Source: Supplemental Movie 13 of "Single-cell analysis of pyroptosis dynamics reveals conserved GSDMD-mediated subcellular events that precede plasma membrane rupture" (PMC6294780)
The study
The authors trigger pyroptosis, a lytic form of regulated cell death, in primary mouse bone marrow-derived macrophages and follow single cells by live spinning disk confocal microscopy.

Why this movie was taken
It follows cell volume in macrophages carrying a functional NLRP1b allele (B6Nlrp1b+) and stimulated with Bacillus anthracis lethal toxin (LeTx), which activates the NLRP1b inflammasome. Red is cholera toxin subunit B-Alexa 594, used to label the plasma membrane (single plane). Green is Sytox Green, a DNA dye in the medium that enters cells once the plasma membrane is permeable to it (maximum projection). Left, transmitted light (DIC); right, fluorescence. Upper row most likely mock-treated, lower row LeTx; this is inferred from the companion movies, as the full legend was not available. The clock starts with imaging and appears to be h:min (00:00 to 01:33). The paper states one image every 1.5 min for this experiment, but the file has about 188 frames, so the spacing per movie frame is unsure. Scale bar 10 µm.

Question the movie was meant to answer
Does the size of the cell change after the toxin, compared with the mock-treated cell, and when relative to the appearance of green signal?

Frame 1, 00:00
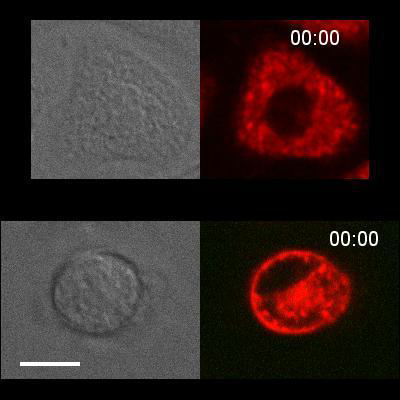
These are two bone marrow-derived macrophages, phagocytes whose cytosolic sensor NLRP1b guards against microbial proteases. From other work, the toxin's protective antigen delivers lethal factor into the cytosol, where it cleaves NLRP1b. The proteasome then degrades the cleaved N-terminal part, freeing a C-terminal fragment that activates caspase-1. Caspase-1 cuts gasdermin D, whose fragments form pores in the plasma membrane. Ions and water then move down their gradients, so the cell may swell before it lyses. The movie tests when size changes relative to Sytox Green entry.

At the start, the presumed toxin-treated cell still keeps Sytox Green out: its nucleus, the large off-centre area without cholera toxin B, is unstained, so its membrane is not measurably permeable to the dye. That does not exclude earlier NLRP1b or caspase-1 activation. Cholera toxin B outlines a smooth, continuous surface and also fills a mass beside the nucleus, probably endosomes and Golgi reached by endocytosis. This cell is already compact and rounded, about 17 by 14 µm, whereas the presumed mock cell is spread and angular around a central nucleus. The rounding could be early toxin response or simply poor spreading, so each cell is best compared with its own starting size.

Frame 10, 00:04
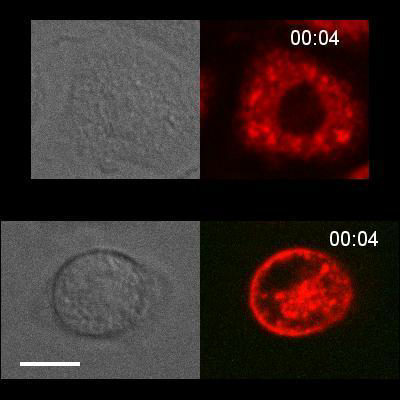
The toxin-treated macrophage takes up no detectable Sytox Green during these four minutes, so its membrane still keeps the dye out. Its outline, traced by cholera toxin B, enlarges slightly and gradually, from about 14 to about 14.5 µm across its short axis, with very little change along the long axis. This could be the first water entry, for example through gasdermin D pores that upset ion balance before detectable dye entry. However, a few percent in one optical plane could equally come from a focus shift, as its rim also looks softer, so this is not yet swelling. The rim stays continuous, without obvious blebs.

The presumed mock cell keeps its spread, angular shape while its interior rearranges: its nucleus shifts by about 2 µm, and cholera toxin B gathers into coarser spots, including a cluster near one corner. These are probably endosomes moving and clustering, the ordinary trafficking of an active macrophage, though a change of plane may contribute. Its panel shows no dye signal but also almost none of the Sytox background seen around the other cell, so dye exclusion in it cannot be judged.

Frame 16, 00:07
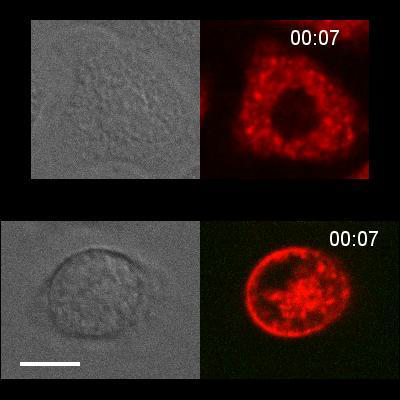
The toxin-treated macrophage still holds its volume and its barrier. Its nucleus remains free of Sytox Green, and the cholera toxin B outline stays smooth, at about 17 by 15 µm. Any further widening is only a percent or two, within frame-to-frame variation, so the slight earlier enlargement has not grown into clear swelling. If gasdermin D pores are already open, the cell is probably offsetting the ion and water leak through pumping and membrane repair, but the inflammasome may equally not have fired yet. The labelled mass beside the nucleus changes shape, its arm toward the rim breaking into separate spots, which suggests that endosomes are still moving.

The presumed mock cell stays spread. Its corner cluster has dispersed, so it was probably a passing gathering of endosomes, or one drifting out of the optical plane. Its nucleus shifts by another 1–2 µm and one corner extends faintly, consistent with ordinary cytoskeletal remodelling.

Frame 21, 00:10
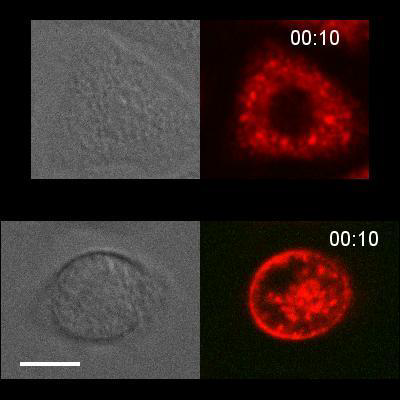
The toxin-treated macrophage is still in its lag phase: it keeps its volume, and its nucleus stays free of Sytox Green. Its cholera toxin B outline remains smooth, at about 17 by 15 µm, so the slight early widening has stalled rather than marking the start of progressive swelling. Either caspase-1 has not yet cut enough gasdermin D, or any open pores are few enough for ion pumping and membrane repair to offset. These frames cannot separate the two. Beside the nucleus, the labelled mass looks more like separate round spots, probably endosomes shifting or spreading apart, although a small focus change could also resolve them better. The whole cell moves by only about half a micrometre, without blebbing.

The presumed mock cell becomes more triangular as its upper part narrows. Its spots keep rearranging around the nucleus, consistent with ordinary remodelling and trafficking, though its softer edge suggests that the optical plane has shifted too.

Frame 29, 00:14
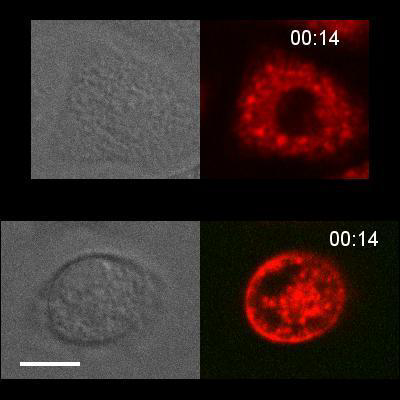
The toxin-treated macrophage remains in its lag phase: about 14 minutes into imaging, it still holds its volume and its nucleus excludes Sytox Green. The cholera toxin B outline stays smooth and close to 17 by 15 µm, without blebs, so there is no net swelling beyond the small early widening. Any gasdermin D pores must still be too few, or too well offset by ion pumping and membrane repair, to produce visible volume change or detectable dye entry. Caspase-1 may equally still be inactive. Labelled spots beside the nucleus keep rearranging, probably through continued endosome movement, though a small focus change could contribute.

The presumed mock cell keeps its roughly triangular spread. Its spots disperse on one side of the nucleus while brighter ones appear along the base, consistent with ordinary trafficking. Its nuclear profile looks slightly narrower, but in a single cholera toxin B plane this could be a different optical level rather than nuclear shrinkage.

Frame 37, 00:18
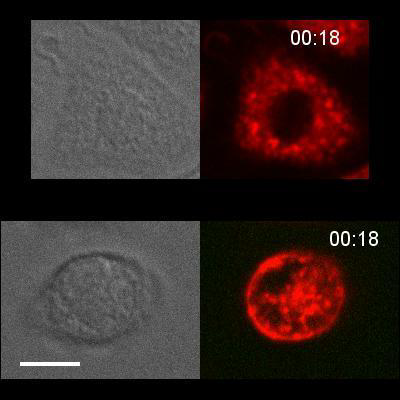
The toxin-treated macrophage is still in its lag phase at 18 minutes. It keeps its volume and excludes Sytox Green from its nucleus, with a smooth cholera toxin B outline at roughly 16–17 by 15 µm and no blebs. The early widening has therefore led to no progressive swelling, and the cell gives no sign yet that gasdermin D pores have overwhelmed its ion balance. Rounded unlabelled areas among the spots near its lower rim look clearer, possibly vesicles or organelle-filled cytoplasm, though a focus shift could also reveal them.

The presumed mock cell narrows slightly while its labelled endosomes, as they probably are, keep redistributing. Its nuclear profile is wider again, which argues against lasting nuclear shrinkage and fits a changing optical level or nuclear turning. Beside it, a faint curved, membrane-labelled process has appeared, also visible in DIC, probably a thin ruffle or extension from a macrophage exploring its surroundings; its owner is unclear.

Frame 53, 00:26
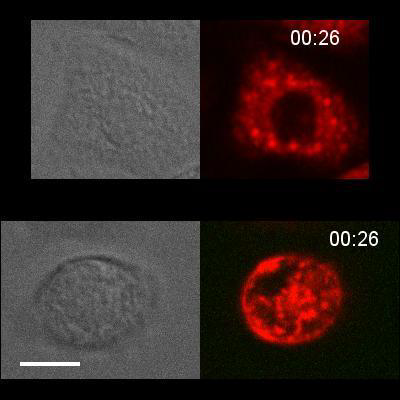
The toxin-treated macrophage still holds its volume and excludes Sytox Green at 26 minutes, so its lag phase continues. Its smooth cholera toxin B outline remains about 17 by 15 µm, and the cell merely shifts by roughly half a micrometre. Whatever caspase-1 and gasdermin D are doing, they have produced neither sustained net water gain nor detectable dye entry. In DIC the body looks broader and its edge fainter, but the membrane outline does not widen with it, so this is more likely a focus change or slight spreading of the cell's margin than swelling. Inside, the labelled spots and strands around the unlabelled pockets still rearrange, but less over a few minutes than at the start, so endosome movement may be slowing.

The presumed mock cell keeps a similar spread shape and nuclear size. Its labelled spots look fewer and coarser, several lying along the lower side of the nucleus, which could reflect endosomes clustering or fusing, or a different optical level. The curved process beside it is gone within about two minutes, which fits a short-lived ruffle, or one that left the focal plane.

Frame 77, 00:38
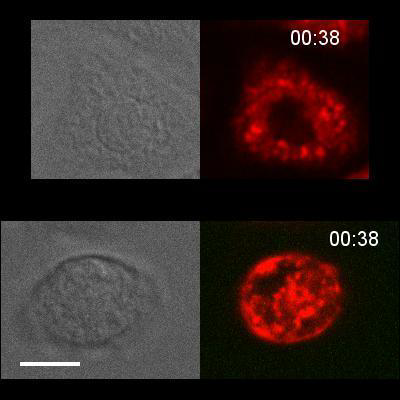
The toxin-treated macrophage remains in its lag phase at 38 minutes: its membrane has neither expanded nor become detectably permeable to the dye. The cholera toxin B outline is still about 17 by 15 µm, and no Sytox Green appears in the nucleus. If gasdermin D pores have formed, the cell is still balancing their ion leak, but caspase-1 may not yet be active. Its labelled organelles have become nearly still: from about 00:30 a bright branched cluster beside the nucleus keeps its shape, so trafficking has slowed although the membrane still excludes dye. Labelled material narrows the unlabelled nuclear area slightly, more simply explained by a slightly different optical level than by nuclear shrinkage. In DIC, a faint skirt shows more clearly along one side, perhaps a thin lamella outside the single membrane plane, so it is not evidence of swelling.

The presumed mock cell keeps its spread, roughly triangular shape. Its spots, probably endosomes, repeatedly gather and disperse, ending as loose clusters on either side of and below the nucleus. Its nuclear profile changes shape without a lasting size trend, consistent with ordinary movement or changing focus.

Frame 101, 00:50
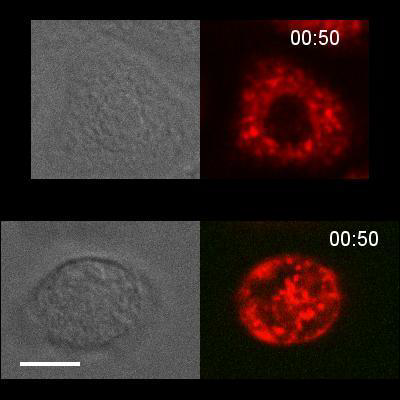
The toxin-treated macrophage is still in its lag phase at 50 minutes: it has gained no measurable volume and its nucleus still excludes Sytox Green. Its cholera toxin B outline stays at about 17 by 15 µm, without blebs, so any gasdermin D pores that exist have not yet overwhelmed ion balance. Its labelled organelles remain nearly fixed, the bright branched cluster keeping its place, so traffic is strongly slowed well before any sign of lysis. An energy shortage or cytoskeletal change from early inflammasome activity could do this, but so could the cell's poorly spread, rounded state. The bright patch under the rim beside the nucleus becomes weaker and more broken up; the rim softens there too, so a small focus change or bleaching could explain it. This is not evidence of membrane damage.

The presumed mock cell stays spread and triangular. Its coarse spots below the nucleus disperse into finer ones, consistent with continuing traffic, and its nuclear profile becomes rounder again, which supports the view that the earlier irregular shape was not lasting shrinkage. So far, neither cell shows sustained swelling or shrinkage.

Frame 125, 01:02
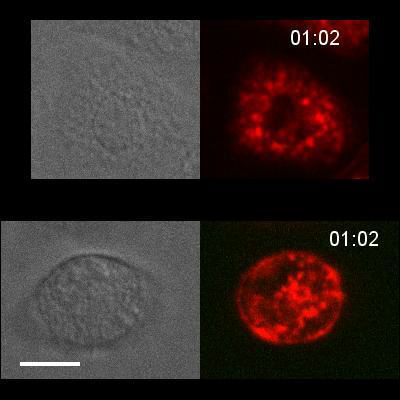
The toxin-treated macrophage may now be starting to swell: from somewhere between 00:56 and 01:00 its cholera toxin B outline widens, reaching about 18 by 15.5 µm from roughly 17 by 15, while its nucleus still excludes Sytox Green. The outline grows along both axes, and the upper edge also moves outward slightly in DIC. The rim becomes a thinner, cleaner line, and the labelled material beneath it beside the nucleus fades. Water entering through ion-leaking gasdermin D pores could produce this, with the membrane pushed outward and the cytoplasm diluted before dye enters detectably. The change is small, however, and a sharper focal plane nearer the cell's equator could look similar, so continued growth is needed to confirm it. There are no blebs, and the labelled organelle cluster keeps its place.

The presumed mock cell keeps its overall spread. Its spots crowd over the nuclear region, leaving less than half the earlier label-free area, yet DIC still outlines a full, round nucleus. Moving endosomes or a different optical level therefore explain this better than nuclear shrinkage. Faint strands beside it probably belong to a neighbour's edge.

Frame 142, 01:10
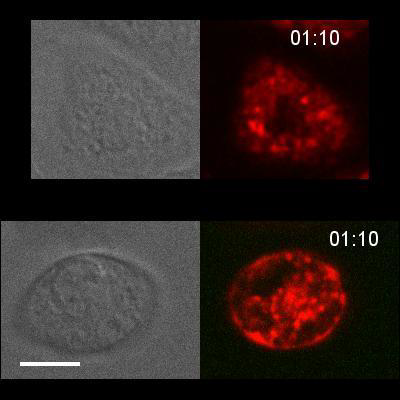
The toxin-treated macrophage now appears to be swelling steadily, confirming the tentative onset just before 01:02. Its cholera toxin B outline grows from about 18 by 15.5 µm to 19.5 by 16.5 µm, roughly a quarter more cross-sectional area than during the lag phase. The cell body broadens in DIC too, making a focus shift alone unlikely, though one plane cannot exclude some flattening. The nucleus still excludes Sytox Green, so expansion precedes detectable dye entry. Gasdermin D pores, about 15–21 nm wide in reconstituted membranes (PMC12547243), should be large enough for the dye, so few or short-lived pores would best fit ion and water entry without it; no pores are seen here. The surface stays smooth without large blebs, probably because membrane folds unfold to supply area. The long-fixed labelled cluster loosens and rounds up as the cell expands, and unlabelled spaces become clearer, consistent with cytoplasmic dilution.

The presumed mock cell shows no comparable growth: it keeps its triangular spread while its labelled spots rearrange. Swelling is therefore confined to the presumed toxin-treated cell.

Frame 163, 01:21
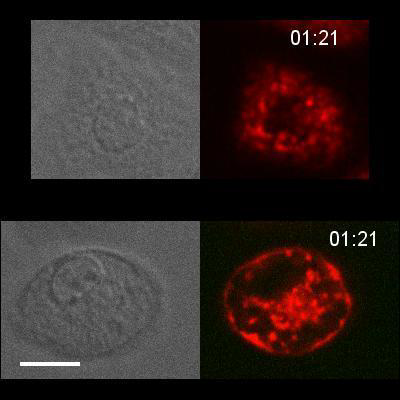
The toxin-treated macrophage keeps swelling while its membrane still holds back Sytox Green, but in two phases. After about 01:12 growth slows, adding only about a tenth to the cross-section between 01:10 and 01:19. At 01:21 the cholera toxin B outline then jumps, within about half a minute, to roughly 21 by 18 µm, about half again the lag-phase cross-section. The step suggests that ion and water entry, probably through gasdermin D pores, is outpacing pumping and repair, although cell flattening could add to it. The smooth rim thins and the unlabelled spaces widen, consistent with membrane folds being drawn out and cytoplasm diluting, while the endosome-like spots stay gathered in the middle.

The nucleus, whose edge had shown faintly in DIC since about 01:10, stands out at the same moment as a round body about 8 µm across with dark clumps, perhaps nucleoli or condensing chromatin. Diluted cytoplasm around it would raise its contrast; a change of focus could also reveal it and exaggerate the step.

The presumed mock cell shows no such growth; its spots merely rearrange around the nucleus.

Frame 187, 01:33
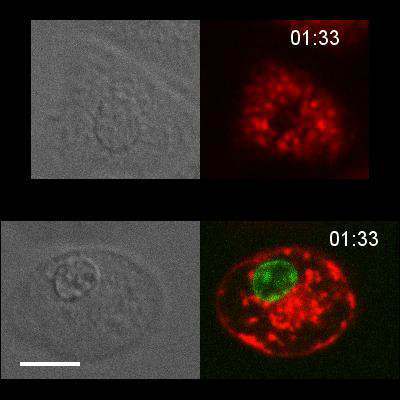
The toxin-treated macrophage now loses its permeability barrier. Its cholera toxin B outline expands by about two-fifths between 01:20 and 01:22, mostly as a broad bulge at the end beside the nucleus where the rim turns faint, peaking near 25–26 by 19 µm. Sytox Green becomes detectable in the nucleus at 01:22, up to a minute after this jump began and about 22–26 minutes after swelling started. It then brightens for the rest of the interval as dye binds DNA, at a rim and in a few clumps, probably heterochromatin. DIC contrast of the cytoplasm fades as the jump occurs, suggesting that cytosol is diluted or escaping; NINJ1 drives membrane rupture in other work, but no tear is resolved. The outline then contracts gradually, to about 23 by 18.5 µm, as if pressure were relieved.

Labelled organelles shift during the jump and then hold nearly fixed positions, as they mostly had since about 00:30, so their stillness is not a consequence of dye entry. The nucleus shrinks from about 8.4 to 7.5 µm, perhaps by condensing. The presumed mock cell stays unswollen, its spots still rearranging.

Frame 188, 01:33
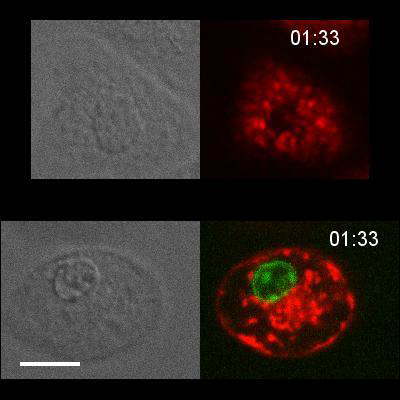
The toxin-treated macrophage is now a lysed, nearly static remnant: within this last minute its cholera toxin B outline is about 23 by 18.5 µm, its labelled organelles keep their places, and Sytox Green stays bound in the nucleus with no clear change in brightness or size. The remnant does not swell further and is still contracting very slowly, having lost about a tenth of its peak cross-section, as expected once the membrane no longer holds an osmotic gradient.

Over the same interval the presumed mock cell, still spread, visibly rearranges its spots around the nucleus, with a cluster reshaping below it. The contrast fits a dead cell without ATP or cytosol, but it was already present during the lag phase and so does not by itself mark death.

For this pair, the toxin-treated cell enlarges from about 00:56–01:00, roughly 22–26 minutes before dye entry at 01:22, jumps and peaks as dye appears and then slowly contracts. These are single-plane areas, so volume itself, including any contribution from flattening, is not measured directly.

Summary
Lethal factor cleaves NLRP1b, and the freed fragment activates caspase-1; gasdermin D pores then let ions and water in until the membrane fails (known from other work; only size and dye entry are seen here). The presumed toxin-treated macrophage first went through a long lag. After a slight early widening, its cholera toxin B outline stayed near 17 by 15 µm until about 00:56–01:00, with Sytox Green excluded; its labelled organelles slowed and were nearly still from about 00:30. It then swelled to about 19.5 by 16.5 µm by 01:10, slowed, and jumped to 21 by 18 µm at 01:21, still dye-free. At 01:22 Sytox Green became detectable in the nucleus as the outline peaked near 25–26 by 19 µm, bulging mostly at the end beside the nucleus. The dye kept brightening while the outline contracted slowly to about 23 by 18.5 µm. The presumed mock cell stayed spread, kept rearranging its probable endosomes and did not swell. Its panel shows almost none of the Sytox background seen in the other, so its dye exclusion cannot be judged.

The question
Yes, partly answered: the toxin-treated cell enlarges, and does so before dye entry. Expansion begins between about 00:56 and 01:00, is clear by 01:10 (about a quarter more cross-section than during the lag) and about half again by 01:21, all without nuclear Sytox Green. Dye appears at 01:22, about 22–26 minutes after onset and up to a minute after the final jump begins, coinciding with peak size. In macrophages given another inflammasome trigger, RodTox, swelling was instead seen after Sytox Blue entry (PMC5682879), so the early, smooth phase may be missed without a membrane outline, or may differ between stimuli. At 01:33 the remnant is still roughly two-thirds larger than in the lag phase. The mock cell's labelled outline ends about 10–20% smaller than at 00:00, partly perhaps through bleaching and a changing optical level. The order is clear for this pair. The size of the volume change is not, because one membrane plane cannot separate swelling from flattening, treatment identity is inferred, and there is one cell each.

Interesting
1. The swelling cell keeps a smooth surface until 01:21, then bulges on one side and, after dye entry, contracts by about a tenth over ten minutes. It may unfold stored membrane, then rupture and slowly release pressure. I am confident of the shape changes, moderately so of the cause. Pyroptotic macrophages lacking NINJ1, or given glycine, keep ballooned membranes (PMC9754625), so comparing such cells, in z-stacks with a membrane-tension probe and a cytosolic protein, would test this; osmoprotectants should blunt the swelling.

2. The nucleus becomes a distinct round body in DIC at 01:21, about a minute before dye is detected, then shrinks from about 8.4 to 7.5 µm. In two companion movies of treated cells a distinct nucleus is also visible before dye appears. Diluted cytoplasm may raise its contrast, or chromatin may change before detectable permeabilisation. I am fairly sure of the order, unsure of the cause, because focus could contribute. A histone–fluorescent protein reporter in z-stacks, with ionic conditions varied, would help.

3. Labelled organelles in the toxin-treated cell become nearly still by about 00:30, some 50 minutes before dye entry, while the mock cell's keep rearranging. Early inflammasome signalling could drain ATP or alter the cytoskeleton, but this cell was rounded from the start and may simply traffic less. I am fairly sure of the slowing, unsure of its cause. An ATP sensor plus tubulin and actin reporters, in cells with and without caspase-1 or gasdermin D, would show what fails first.

